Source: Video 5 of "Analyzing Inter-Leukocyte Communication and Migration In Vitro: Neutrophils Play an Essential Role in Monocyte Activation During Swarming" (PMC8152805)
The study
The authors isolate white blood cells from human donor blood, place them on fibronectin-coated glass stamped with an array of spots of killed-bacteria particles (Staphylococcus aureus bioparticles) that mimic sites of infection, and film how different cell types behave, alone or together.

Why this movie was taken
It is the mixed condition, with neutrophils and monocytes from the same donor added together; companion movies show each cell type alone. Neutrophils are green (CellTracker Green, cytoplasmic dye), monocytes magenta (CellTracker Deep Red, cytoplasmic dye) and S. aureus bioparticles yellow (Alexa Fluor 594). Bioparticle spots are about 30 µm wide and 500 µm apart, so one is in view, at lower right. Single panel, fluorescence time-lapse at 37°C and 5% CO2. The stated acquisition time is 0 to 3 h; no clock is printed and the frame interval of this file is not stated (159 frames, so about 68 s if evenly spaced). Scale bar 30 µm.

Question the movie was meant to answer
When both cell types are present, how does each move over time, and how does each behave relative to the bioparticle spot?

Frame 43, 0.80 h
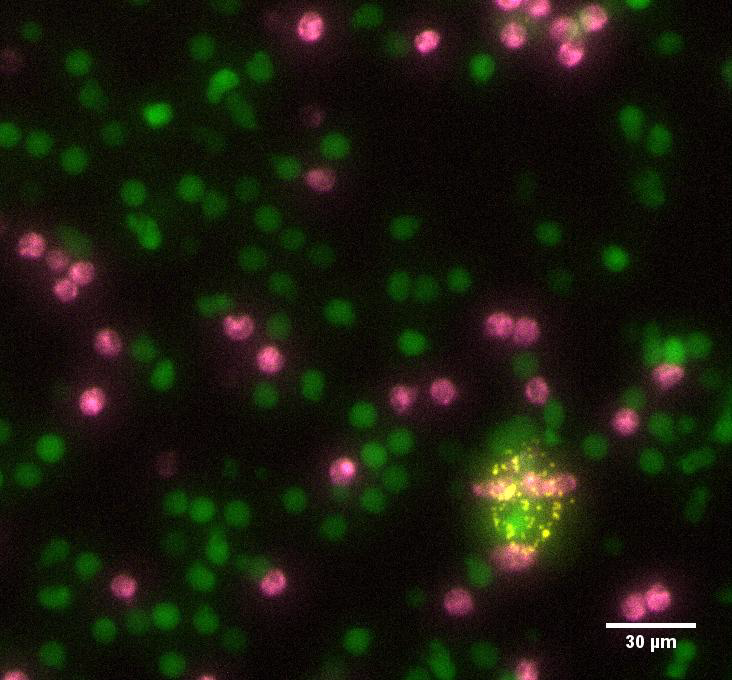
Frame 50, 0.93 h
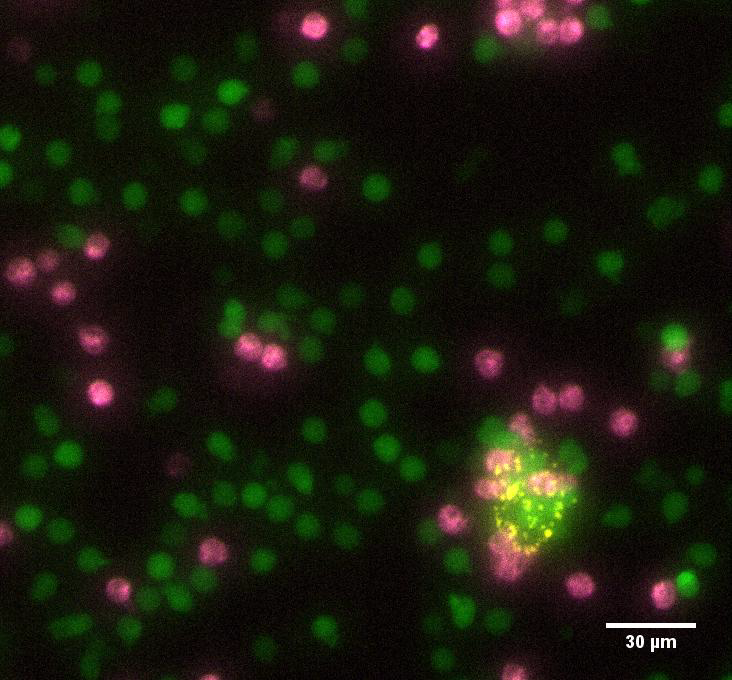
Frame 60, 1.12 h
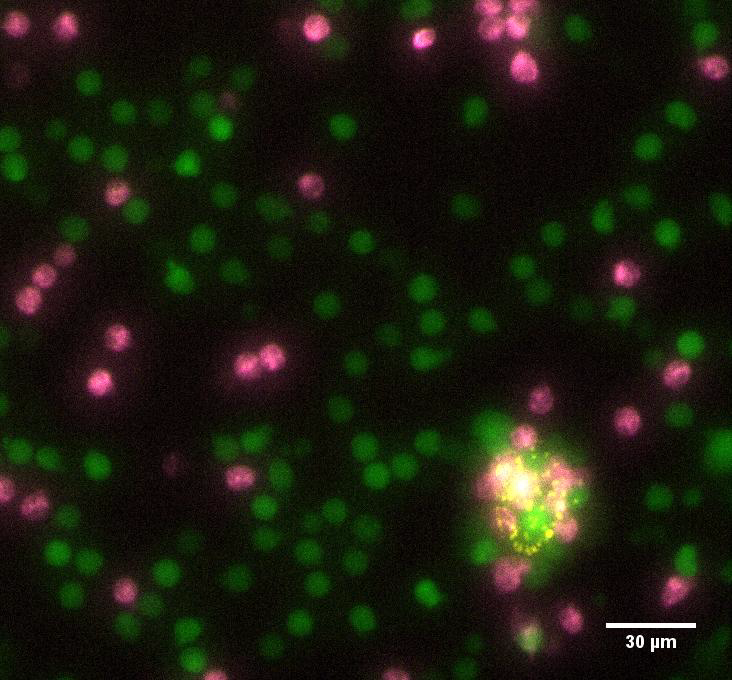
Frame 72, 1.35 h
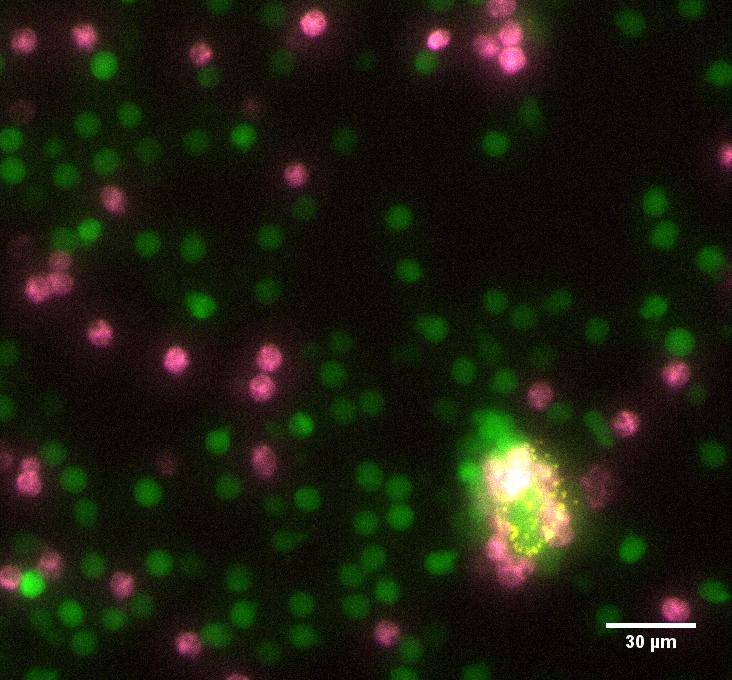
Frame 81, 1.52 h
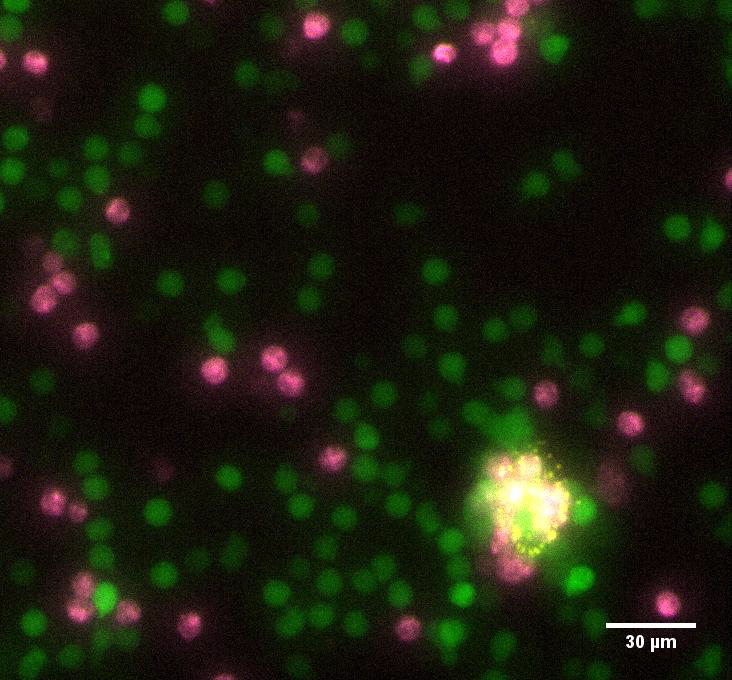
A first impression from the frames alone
Monocytes gather in rosettes around single bright neutrophils away from any visible particles. Seen: by about 0.7-0.8 h several monocytes collect around neutrophil signal at the top of the field, and around 2.4-2.56 h three or four sit around one bright neutrophil. A similar group surrounds a bright neutrophil at lower left and later disperses; one monocyte contacts a bright neutrophil on the right. The repeated motif suggests that particular neutrophils, and not only the patch, attract or hold monocytes. Inference: these neutrophils may be activated, carrying a stray particle, or dying and emitting find-me signals. Established: monocytes and macrophages can respond to and engulf dying neutrophils. Chance clustering and mutual monocyte attraction remain possible.

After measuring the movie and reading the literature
Monocytes gather beside a stray yellow speck
The monocyte cluster at the top of the movie forms beside a small stray yellow speck fixed to the glass, before the bright neutrophil arrives, and brightly dyed neutrophils in general do not attract monocytes, although one moving bright neutrophil was briefly accompanied by two.

Missing tests first: there is one mixed movie, no raw particle channel, no view above the frame and no death marker, and this speck could not be compared with specks lacking clusters. Cause is therefore untested.

The first reader saw monocytes ringing bright neutrophils away from any particle. The top cluster is real: monocytes there rise from two to about five in frames 33-48. The largest off-patch group peaks at five in frames 31-100, against a random 95% point of three. Two results limit this: groups of up to four exist before this cluster forms, and after frame 100 no group exceeds three. In the unmatched monocyte-only movie no off-patch group exceeds three.

But a particle is visible. A small yellow speck sits at the site from frame 1 and shifts with the printed patch as the stage drifts, about 16 px right and 7 px down, so it is fixed to the glass. The bright neutrophil that completes the late 'rosette' enters only at frame 73, some 35 frames after the cluster formed. The simplest reading is a small gathering at stray bacterial material, about 65% likely. Against it, the neutrophil rise at the site is brief (6.5 in the box, where about four are expected) and then falls to about two, so a true neutrophil swarm there is not shown. Neutrophil-only Video 3 has, by eye, one gathering near a speck and haze.

Brightness is not the cue. Bright neutrophils average 0.63 nearby monocytes against about 0.3, but two cells carry the excess. Without them the average is 0.19, and 0 of 424 detections have three neighbours. The longest companionship, 99 frames, is with a dim neutrophil at the left. The right-edge case is one monocyte touched by one neutrophil.

The lower-left event differs. One bright, shape-changing neutrophil crosses about 35 um in frames 66-92. Of five monocyte tracks linked to it as moving pairs, two stay close for 13-15 frames, moving 56-61 px, near the top 5% of monocyte displacements. No particle was seen in it. Pairs lasting ten or more frames are common with dim neutrophils too, so chance contact and adhesion are not excluded, and leading or towing is untested.

The paper reports neutrophil-dependent recruitment to printed targets, with one donor an exception. Monocyte chemotaxis to neutrophil trails is published (PMC7806483). What is left is a stray site and one moving group.

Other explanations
1. Bright neutrophils as a class attract monocytes. For: 0.63 vs about 0.3 neighbours. Against: the excess is two cells; the rest average 0.19, and a dim neutrophil has the longest companionship. About 5%.
2. Dying neutrophil or debris at the top emits find-me signals. For: diffuse haze; weak neutrophil accumulation. Against: no marker; the bright cell comes after the cluster. About 15%.
3. Mutual monocyte attraction. For: groups of up to 4 in frames 1-30 of the mixed movie. Against: none above 3 in Video 4, where random gives about 2.7. About 10%.
4. Chance. Top: unlikely in frames 31-100, not excluded after 100; about 5%. Lower left: pairs of 10 or more frames with dim neutrophils are common here, so chance encounter plus contact is live, about 40%.
5. Lower-left neutrophil carries an ingested particle. No punctum seen in red; small or out-of-focus ones would be missed.

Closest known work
PMC8152805 (source, opened): same cells and particles, monocytes recruited to printed targets when neutrophils are present. Here the site is one unprinted speck; that is a small addition.
PMC7806483 (opened in passages): human neutrophil trails and vesicles attract monocytes through MCP-1/CCR2, and earlier work it cites has trails guiding monocytes. Left as possibly new: one neutrophil with monocytes moving in apparent contact, seen once.
PMC11971313 (opened in passages): monocyte-neutrophil contacts and clusters at mouse hair follicles; different tissue and stimulus.
PMC10777075 (search result only, not opened): neutrophil crowding on a swarming chip.

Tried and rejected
Unmixing as R minus 1.6B was too noisy at monocyte edges; replaced by min(R,G)-B with filtering and averaging. Whole-field speck search returned mostly monocyte fringes, so other specks, with or without clusters, are uncounted. Crashed scripts were redone (redone in 16, 25, 32). Video 3 bright cells: no lasting excess of neighbours (1.30 vs 1.11 in frames 21-60, 0.67 vs 0.98 in 61-100; crude detector). Video 4 patch centre was misestimated by roughly 35 px; the 110 px exclusion still covers the printed patch. Video 4 has more cells and its own donor or display scaling, so it is not a matched control. Tracks fragment and identity swaps are possible; some dim 'neutrophils' beside monocytes may be colour bleed-through. The earlier draft's 'miniature swarm' and 'persists beyond random over 100 frames' were withdrawn after this check.

